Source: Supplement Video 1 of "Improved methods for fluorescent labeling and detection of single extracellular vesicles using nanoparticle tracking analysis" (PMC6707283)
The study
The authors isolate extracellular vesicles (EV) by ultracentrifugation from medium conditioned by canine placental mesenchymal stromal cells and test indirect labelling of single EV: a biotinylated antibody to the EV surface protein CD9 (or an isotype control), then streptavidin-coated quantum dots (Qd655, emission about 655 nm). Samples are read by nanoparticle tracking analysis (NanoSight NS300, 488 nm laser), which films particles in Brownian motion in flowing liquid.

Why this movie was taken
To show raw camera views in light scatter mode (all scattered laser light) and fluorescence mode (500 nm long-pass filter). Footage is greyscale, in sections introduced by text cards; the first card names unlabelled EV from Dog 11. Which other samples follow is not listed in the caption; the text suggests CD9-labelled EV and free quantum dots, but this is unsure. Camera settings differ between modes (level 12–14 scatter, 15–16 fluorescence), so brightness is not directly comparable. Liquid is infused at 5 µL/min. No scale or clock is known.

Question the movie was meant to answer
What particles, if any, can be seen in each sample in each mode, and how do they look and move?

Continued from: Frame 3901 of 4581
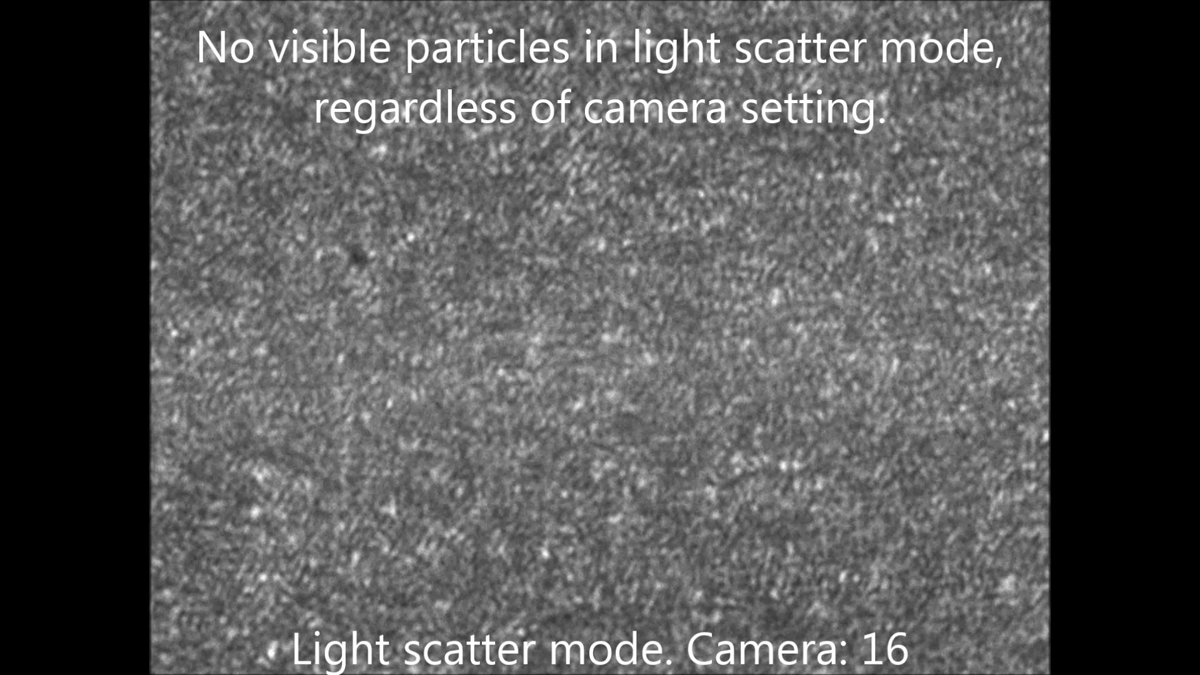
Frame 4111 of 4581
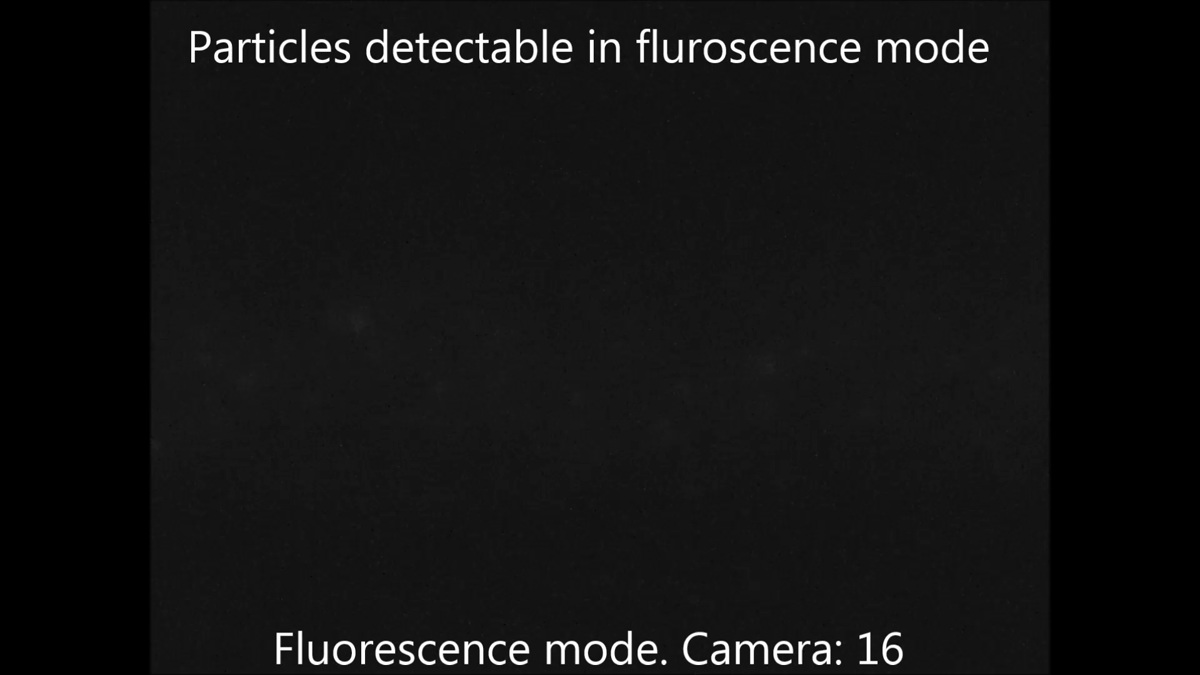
Free quantum dots probably now reveal themselves by their own emission: fluorescence mode shows two faint, diffuse spots and perhaps three fainter ones, where scatter showed no drifting particle for another 175 frames at the same camera level, 16. This makes an empty sample less likely, although scatter and fluorescence were not recorded at the same instant. Absorption of 488 nm light and emission near 655 nm let a dot pass the filter even when its scatter is lost in the speckle, whose grains stayed fixed throughout.

These spots are far dimmer and fewer than the emitters in the labelled preparation at level 16, as expected if a labelled vesicle gathers several dots on one membrane. Concentration and focus could also contribute. Their softness fits fast diffusion smearing a single dot during exposure, but defocus or small clusters would look similar. The faint central band may be unresolved dots or background light along the laser. One fluorescence view cannot show blinking or motion.

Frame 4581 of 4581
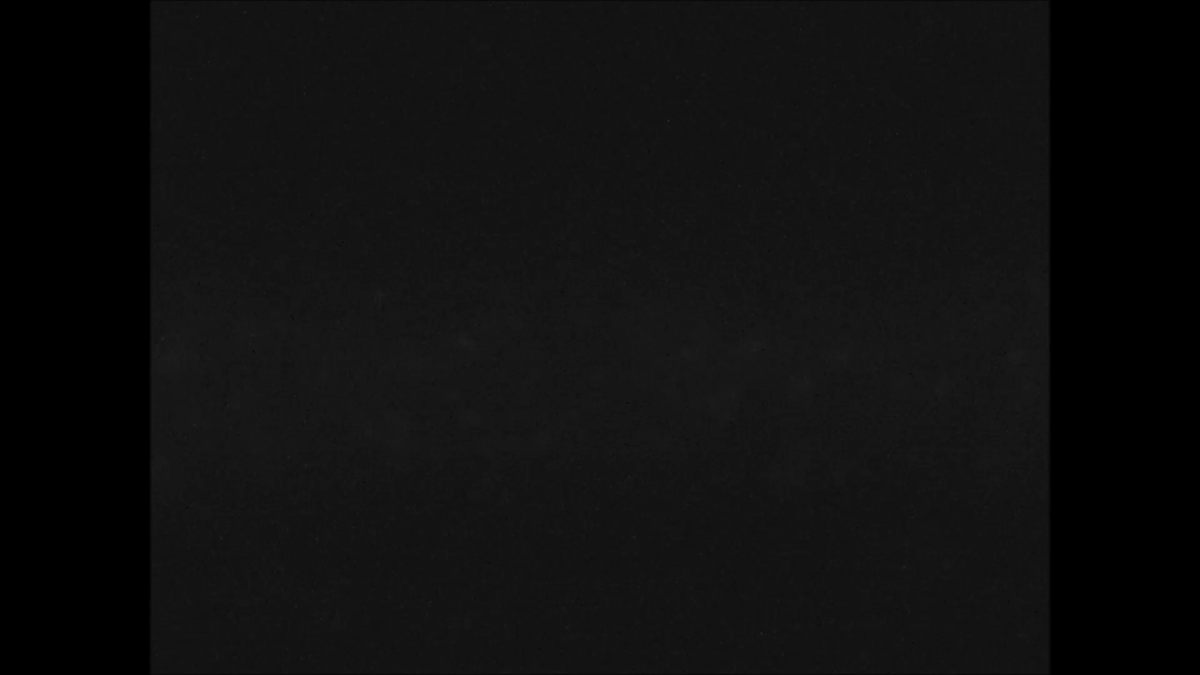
The free quantum dots probably go on drifting through the laser beam as faint emitters, though none can be followed. From a handful to about a dozen dim spots rise above the noise in each view, where unlabelled vesicles gave about one. Their pattern is already unrecognisable 8 frames later. Labelled vesicles keep a trackable pattern over the same step, and would do so even if dimmed to this brightness. The spots therefore behave unlike the fixed speckle and unlike vesicles. Fast diffusion in and out of the thin lit layer would explain it, but blinking of single dots would look the same, and the sampling cannot separate them.

The spots stay within the faint central band, which persists. Unlabelled vesicles at level 16 showed only a trace of such a band, about a quarter as strong, so unresolved dots now seem a likelier source of most of it than stray light, though recordings may differ in other ways.

Across the movie, unlabelled vesicles were seen only in scatter, the labelled preparation in both modes with single particles followed across the switch, the mixture with only a few emitters among many scatterers, and free dots probably only in fluorescence. The labelled preparation's brighter, ringed emitters thus fit several dots gathered on vesicles. With no isotype control identified, CD9-specific binding remains unproven here.

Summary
Extracellular vesicles from canine placental stromal cells scatter laser light because their refractive index differs from that of the fluid. Flow carries them through the beam while Brownian motion shifts them individually. Anti-CD9 and streptavidin quantum dots should add emission that passes the 500 nm filter.

Unlabelled particles appeared in scatter (frames 217–489), vanished at once in fluorescence (497–785), then returned in scatter (793–1145). The labelled preparation showed about thirty particles per view in scatter (1361–1585) and about twenty-five in fluorescence (1593–2113). Most strong scatterers could be matched to emitters across the switch, and at least four emitters were matched back to scatterers at 2121–2129. In the mixture of labelled and unlabelled vesicles, announced at 2297, about twenty particles scattered at first (2505–2737), but only two to five glowed (2745–3049). Scatter then returned (3057–3345), and a second fluorescence view again showed three to five emitters (3353–3430). Free dots, announced at 3441, gave no drifting scatterer (3649–4097) and only faint, rapidly changing spots in fluorescence (4113–4581). Flow and focal depth explain most changes in particle appearance. One unlabelled pair met and travelled side by side (1065–1121), but no particle was seen to fuse or break up.

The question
The movie largely answers this. Unlabelled particles are clear points or ringed discs, drifting and jittering, in scatter only. Labelled particles are drifting points, rings and glows in both modes, and single ones can be followed from scatter into fluorescence (1585–1593) and back (2113–2129). In the mixture most scatterers lack detectable emission, while a few individuals cross the switch glowing (2737–2769, 3345–3369). Free dots show no mobile scatter and form a faint band of spots whose pattern is lost within 8 frames, unlike vesicles. These contrasts support labelling of vesicles or other sizeable particles. No isotype control is shown and camera levels varied, sometimes behind an unchanged caption, so CD9-specific binding and particle size remain unproven.

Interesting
Scatter and emission were only loosely coupled. The largest labelled scatterer was also the brightest emitter (1585–1633), yet in the mixture some faint scatterers glowed while a fairly bright point did not (2737–2769). Placental vesicles bound by quantum dots were reported to gain fluorescence roughly with surface area, while scatter rises far more steeply with size [PMC4641874]. That alone would loosen the link, but unequal CD9, cross-linked clumps and the presence of vesicles that never met label could add to it. Confidence is moderate for the mismatch and low for its cause. Simultaneous two-channel imaging of single vesicles, size fractionation and monovalent streptavidin would help separate these.

Several mixture particles scattered only 8 frames after an almost empty fluorescence view at level 16 (3049–3057), and emitters stayed few in both mixed fluorescence views. Label therefore probably did not spread strongly to the added vesicles, although a few dots per vesicle might go undetected and the mixing ratio is not given. Confidence is moderate. Mixing dot-labelled vesicles with vesicles carrying a distinct membrane dye, then measuring co-localisation over hours, would test transfer directly.

Free dots lost their pattern within 8 frames, while vesicles drifted recognisably. Fast diffusion fits, because a dot is several times smaller than a vesicle, but blinking would look alike. Confidence is high for the contrast and low for the cause. Faster frames, or dots fixed to glass, would separate the two.

